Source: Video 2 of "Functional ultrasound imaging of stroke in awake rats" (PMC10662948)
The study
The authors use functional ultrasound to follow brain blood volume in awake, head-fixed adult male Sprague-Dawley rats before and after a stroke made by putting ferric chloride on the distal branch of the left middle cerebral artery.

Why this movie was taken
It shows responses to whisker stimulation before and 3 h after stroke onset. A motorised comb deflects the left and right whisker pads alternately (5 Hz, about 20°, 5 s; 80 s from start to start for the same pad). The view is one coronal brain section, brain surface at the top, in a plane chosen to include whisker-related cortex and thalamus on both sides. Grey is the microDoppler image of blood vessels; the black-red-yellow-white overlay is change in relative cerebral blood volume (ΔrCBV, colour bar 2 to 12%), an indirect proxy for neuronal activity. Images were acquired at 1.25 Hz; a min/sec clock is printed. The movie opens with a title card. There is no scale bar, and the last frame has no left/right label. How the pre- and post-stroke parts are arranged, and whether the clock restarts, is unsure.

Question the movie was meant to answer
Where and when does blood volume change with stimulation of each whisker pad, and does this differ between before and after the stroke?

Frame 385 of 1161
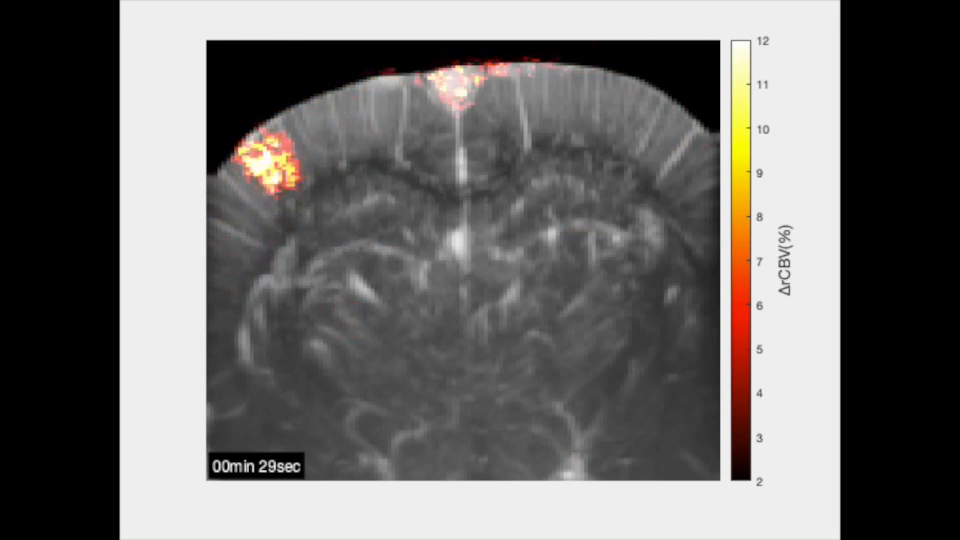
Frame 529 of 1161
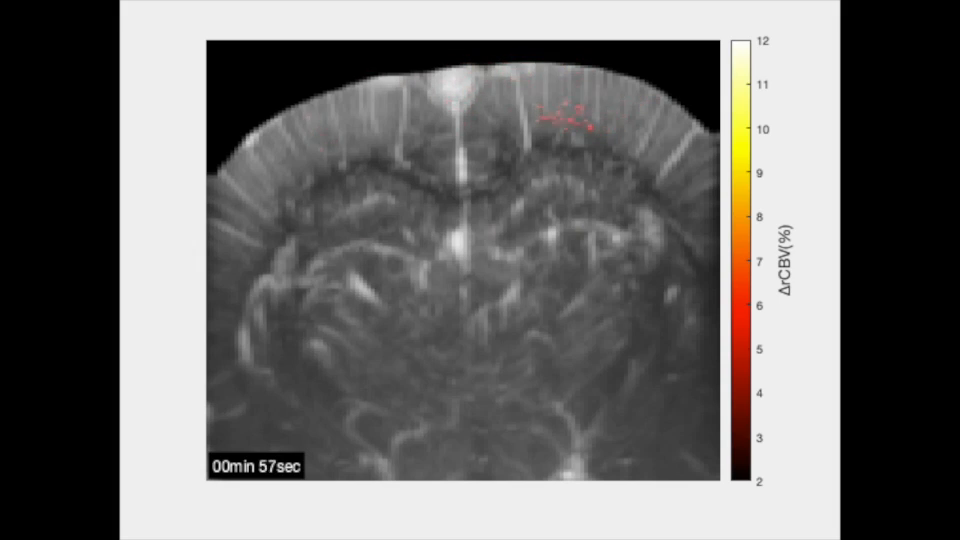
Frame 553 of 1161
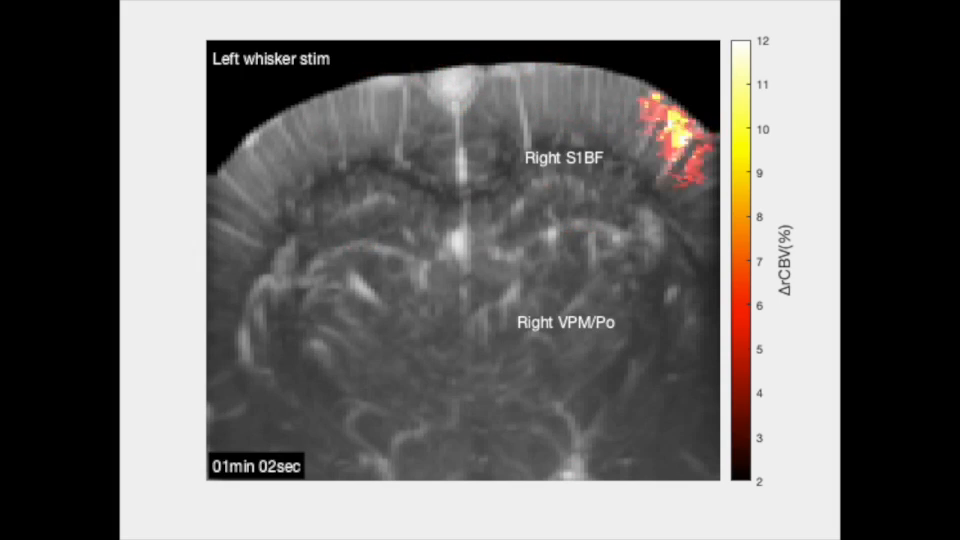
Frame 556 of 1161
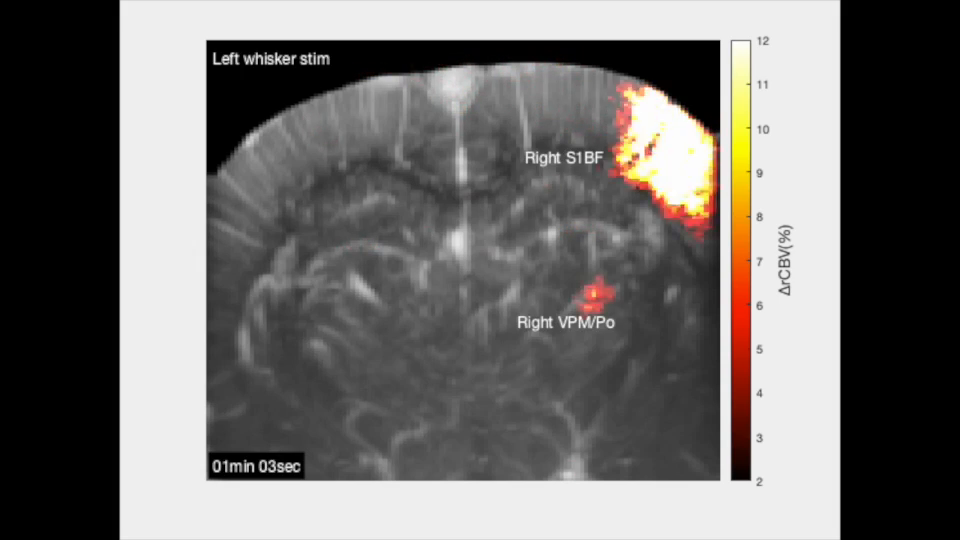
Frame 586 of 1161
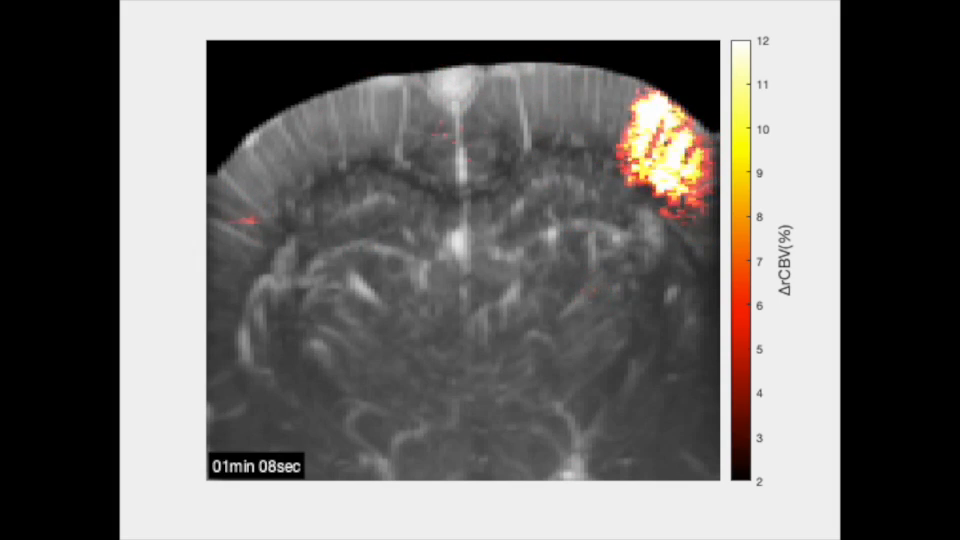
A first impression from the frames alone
Barrel cortex dips and rebounds after touch in all three visible cortical responses. In the frames, blood volume falls to a low about 5-6 s after touch ends and rises again at about 7-8 s (left pre-stroke 30 then 32 s; right pre-stroke 71 then 73 s; right post-stroke 70 then 72 s). The rebound stays in the barrel field and VPM/Po stays below the cutoff. Three repeats at similar delay argue against chance. From other work, blood volume can oscillate in awake rats during 5 Hz whisker stimulation without matching neuronal changes [PMC3556776], so arteriolar tone overshooting is a plausible cause. The comb brushing whiskers as it returns is another.

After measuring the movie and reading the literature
Touch-evoked blood surge fades, then briefly returns
In all three strong touch-cortex responses shown in this movie, the extra blood fades after whisker brushing stops and then comes back weakly about seven seconds later; the paper's own averaged curves show small bumps at a similar time without comment, and the cause is untested.

The cause of this event cannot be tested from the movie: there are no unclipped trials, whisker video, comb-only trials or electrodes. What can be tested is whether it is there, and it is.

Brushing one whisker pad for 5 s floods the opposite barrel cortex with extra blood. In 3 of 3 visible cortical responses the surge fades and a weaker patch then lights up in the same place. Captions put stimulus end at about 25 and 65 s. Overlay area is lowest at 30.4, 70.8-71.6 and 70 s and peaks again at 32, 73.2 and 71.6 s, for left pre-stroke, right pre-stroke and right post-stroke. That is 6.6-8.2 s after touch ends. The patch lies 93-99% inside the main response and exceeds any rest fluctuation. The left case is weakest: its low is shallow and overlaps a midline flash. Values below about 4-5% are uncoloured, so "dip" means a fall below the display limit, not below baseline.

The three responses are not three animals. Rest noise is almost absent after stroke while single trials in the paper are noisy, so I infer a trial average, probably from one rat.

The paper plots related features without remark. Its five-rat mean has a clear bump about 12 s after onset in right pre-stroke cortex, but only a shoulder on the left and weak inflections post-stroke. The 45-trial means have bumps or steps at about 9 and 12 s, and rat #5 has a bump on the right and a faint hump on the left. So a second rise survives averaging in part, at about 1% against an 18% peak, near baseline ripple. Rat #5 shows similar bumps in thalamus, against a cortex-only event. The text says only that signal slowly returns to baseline. Fig. 3-supp 3, area-under-curve plots by its caption, was not opened.

Best guess, about 50%: vascular ringing. The nearest paper opened, PMC3556776, found blood-volume oscillations in awake rats not matched by neural activity. But those were faster and occurred during stimulation, and here an even 4 s rhythm appears cleanly in only 1 of 3 responses. Rivals are later whisker contact or movement (27%; no midline flash at the rebounds speaks against it) and tail ripple exaggerated by the cutoff (20%). Video 1 cannot test any of these.

The remaining novelty is narrow: a second rise after, rather than during, a short stimulus, in one movie. The observation is confirmed; the arteriolar mechanism is inference.

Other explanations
1. Extra sensory input or behaviour after the stimulus (comb settling, whisking, movement): about 27%. FOR: combs are motor-driven and no whisker video was found in the Methods passages read; midline/surface flashes occur near 21 s and at 28.8 and about 30 s. AGAINST: similar delay with both combs and in both sessions; no midline overlay at the three rebound peaks. Not tested directly.
2. Ripple on a slow tail, exaggerated by the hard colour cutoff: about 20%. FOR: averaged curves have baseline ripple of similar size; spontaneous patches occur; in Fig. 3-supp 1 the first bump is at about 9 s after onset, earlier than the movie's 11.6-13.2 s. AGAINST: similar delay in 3 of 3 responses; right pre-stroke pixels go from uncoloured to about 9% or more.
3. Decode, splice or duplicate-frame artefact: under 3%; changes are gradual and local and the clock runs on.

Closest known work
Nearest: PMC3556776 (opened by keyword). Same: awake rat, barrel cortex, 5 Hz whisker-pad stimulation, multiphasic blood volume, with oscillation not seen in neural records or under anaesthesia. Differs: second peak is 3-3.5 s after the first and during a 16 s stimulus; no post-offset rebound in passages read. LEFT AS NEW: only that a second rise follows the END of a 5 s stimulus, seen in 3 of 3 responses of one movie, including the healthy hemisphere 3 h after stroke.
PMC4517464 (opened by keyword): awake mice, partial decline then second peak during stimulation.
PMC12604857 (opened by keyword): mouse post-stimulus blood-volume undershoot, abolished by removing type-I nNOS neurons; no rebound described in passages read.
PMC9010417 (opened by keyword): locomotion slows return to baseline in awake mice; bears on the behaviour rival.
PMC7410342 (not opened, search result only): nitric-oxide model of vascular dynamics; a lead.

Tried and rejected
Frame-duplication or splice artefact: rejected. Rest fluctuation alone: smaller than every rebound, though only about 3 times smaller than the left one. Midline flash producing the rebound: none at 32, 73 or 72 s, but one overlaps the left low at about 30 s. Regular 4 s rhythm in all responses: not supported (1 of 3 clean). Colour-to-percent conversion: unreliable because of transparency, clipping and a rough mask, so areas are used. Cortex-only claim: weakened by VPM bumps in rat #5. First analysis of the colour bar failed and was redone.

